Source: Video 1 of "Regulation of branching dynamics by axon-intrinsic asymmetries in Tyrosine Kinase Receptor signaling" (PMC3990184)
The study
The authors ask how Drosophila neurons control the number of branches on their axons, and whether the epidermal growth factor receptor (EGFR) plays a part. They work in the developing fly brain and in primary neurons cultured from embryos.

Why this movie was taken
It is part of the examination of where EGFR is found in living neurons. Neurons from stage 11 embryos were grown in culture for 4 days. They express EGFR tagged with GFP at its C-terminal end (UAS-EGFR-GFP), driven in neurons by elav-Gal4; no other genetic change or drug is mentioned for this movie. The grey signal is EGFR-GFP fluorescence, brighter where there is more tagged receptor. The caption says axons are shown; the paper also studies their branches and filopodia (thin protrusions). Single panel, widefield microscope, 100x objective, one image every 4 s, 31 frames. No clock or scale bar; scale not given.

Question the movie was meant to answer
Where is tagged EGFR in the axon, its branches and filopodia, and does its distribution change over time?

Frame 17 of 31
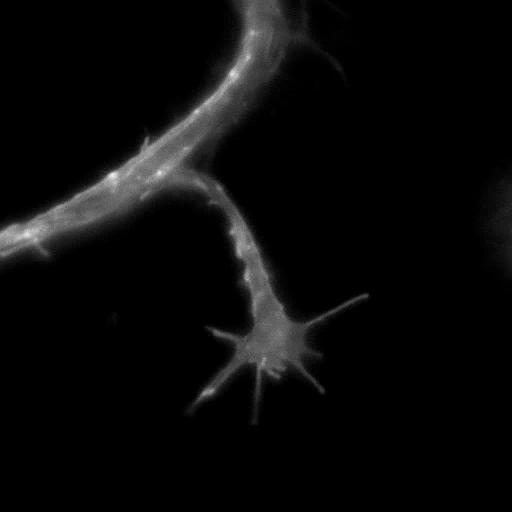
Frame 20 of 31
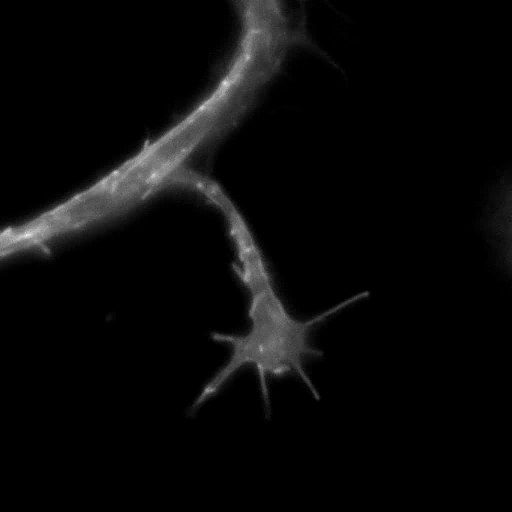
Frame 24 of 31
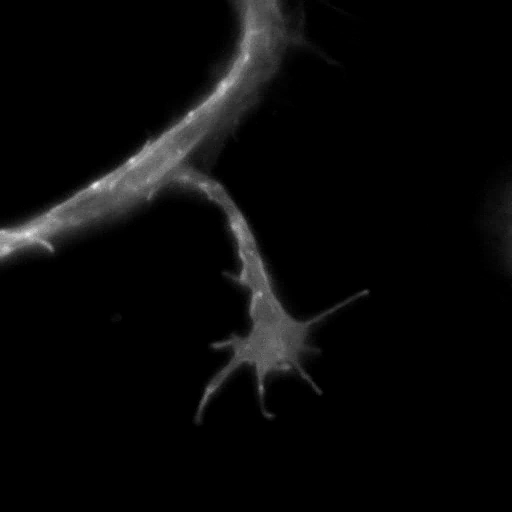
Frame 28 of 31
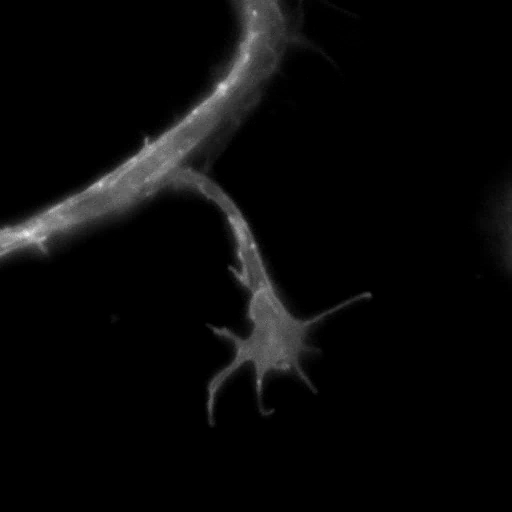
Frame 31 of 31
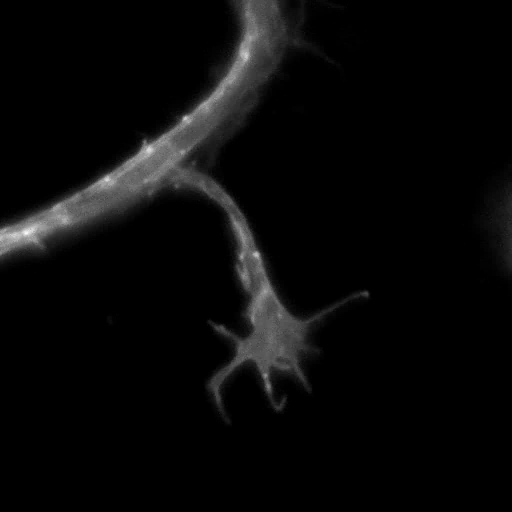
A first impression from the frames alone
A receptor patch waits at a filopodium's base, enters, and stalls partway; a second spot appears later. Frames: an EGFR-GFP patch forms in the cone margin, splits, and one piece sits at the filopodium's base. It then smears into the filopodium and stands as a compact spot partway out by about frames 22-23, where it stays. A second spot is present nearer the base by frame 31. Established: filopodial actin normally flows back toward the cell, so outward movement needs myosin transport, membrane flow or diffusion of a cluster. Inference: the base may act as a gate that admits receptor in packets, separate from the continuous membrane pool. Only one entry is seen, with one smeared frame.

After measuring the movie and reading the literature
Bright receptor patch enters a filopodium and stalls
In one of eleven thin protrusions examined on cultured fly neurons, a bright patch of tagged EGF receptor sat at the root for about 8-12 seconds, moved out within about 8 seconds and then hung there for at least 36 seconds, but whether it is a packet of receptor or a fold of membrane cannot be told.

The sequence is in the pixels, once. A bright EGFR-GFP patch reaches the root of the lowest filopodium by frame 18, stays through frame 20, is elongated and 6 px further out in frame 21, and is a compact spot another 16 px out in frame 22. Root excess falls as shaft excess rises, and the filopodium does not grow in that step. The spot lasts to the end, slipping back about 7 px by frame 28. The second spot exists in the final frame only.

The meaning is open because the deciding tests cannot be run: there is no membrane, actin or endosome marker and only one image every 4 s. The filopodium also swings, blurs in frames 19-21 and refocuses in 22. A receptor-rich endosome or cluster moving outward is slightly favoured (45%): the spot stays compact and no wider than the shaft had been, through bending and hooking. A membrane fold or lump is close behind (40%). The shaft widens behind the spot from frame 23, and in Video 3 compact bright patches in three filopodia become visible side bumps and back. Buckling and bending waves in filopodia are published.

Across Videos 1-3, the full wait, entry and stall is seen in 1 of 11 filopodia examined. One more, in Video 3, shows a patch moving from the cone margin into the shaft over frames 45-48; it does not stall, and is lost as a compact spot in the next frame. Many other patches in Videos 2 and 3 drift inward, about 2-3 px per frame in four of six filopodia measured, which resembles published inward drift on filopodia, but some of them are bumps. In Video 1 little or no inward drift could be measured, so I do not claim the entry worked against a flow. Video 4 is not usable.

The source paper already says, citing this movie, that EGFR is transported into and out of filopodia, and its model draws puncta in branches. The passages and figures read do not isolate an entry, wait or stall. Outward movement from filopodium bases is known for myosin X, and endocytic hot-spots at bases are known in growth cones.

What is left as new is the time course of one entry and its stall. A gate admitting receptor in packets is untested: failed entries were not counted and receptor already fills the shaft. This is a well-measured single example of a behaviour the paper claims in general, with low added interest.

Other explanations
1) A membrane lump, fold or twist, bright when compact or edge-on, moved by a flexing or rotating actin core: about 40%. For: in Video 3 compact bright patches turn into side bumps and back: right-hand filopodium frames 4-9, lower filopodium frames 32-39, upright filopodium frames 67-71. In Video 2 a bright bulge coincides with a kink at the root. In the left neighbour a patch sits where the wide base narrows and disperses as it bends. The target shaft widens behind the spot. Filopodia twist, buckle and carry bending waves (PMC8960877, PMC9068697). Against: the target spot never opened into a bump in frames 22-30 and is 5-6 px across, like the shaft before.
2) The spot came from another depth or arose in place while the root patch left independently: about 12%. For: frames 19-21 blurred. Against: elongated intermediate in frame 21; width-summed signal also rises.
3) Noise or pure focus artefact: about 3%. Against: lasts to the end of the movie, contrast over 3 times the frame 4-20 maximum.
Overlap with neighbouring stubs is unlikely: they move away in frames 19-22.

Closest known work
Nearest: PMC3990184 (source, opened): claims EGFR transport into and out of filopodia from this movie. Left as new: the timing of one entry and its stall.
PMC2518865 (opened in part): virus particles move inward along HeLa filopodia at 2.2 um/min with actin flow; outward seldom; cites Lidke 2005 (not opened) for activated EGFR moving inward. Same inward drift as many patches here; differs from the outward steps.
PMC7687062 (opened in part): GFP-myosin X puncta move both ways and can be stationary in dendrite-like filopodia of neurons, and DCC is a myosin X cargo. Similar behaviour; motor rather than EGFR.
PMC5651867 (opened in part): myosin X gathers at filopodium bases and moves outward at about 247 nm/s; integrin translocates along filopodia.
PMC3337222 (opened in part): endocytic hot-spots at filopodium bases in growth cones; same site, membrane retrieval.
PMC8960877 and PMC9068697 (opened in part): twist, buckling and bending waves; support the fold rival.

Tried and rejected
Saturation, stage drift, growth and plain focus change. Stub overlap. My first report said no outward movement repeats in other movies; a closer look at Video 3 found one, so that is withdrawn. I also first read inward-drifting patches in Video 3 as receptor cargo; checks show several are bumps in outline, so that drift is not evidence about receptor alone. Lag correlation: about 2-3 px per frame inward in 4 of 6 filopodia of Videos 2-3; some longer lags hit the search limit, the shuffle threshold was from lag 2 only, and the other two were weak or uneven. In Video 1 itself: target before entry no drift detected, left filopodium 0 px at lags 1-3, right about 1 px over 2-4 frames, so an inward flow opposing the entry is not shown in this cell; a synthetic +3 px texture was recovered. Shaft totals in frames 28-31 were not used (root widening, failed trace in 30). No pixel size was found, so no physical speed is claimed.

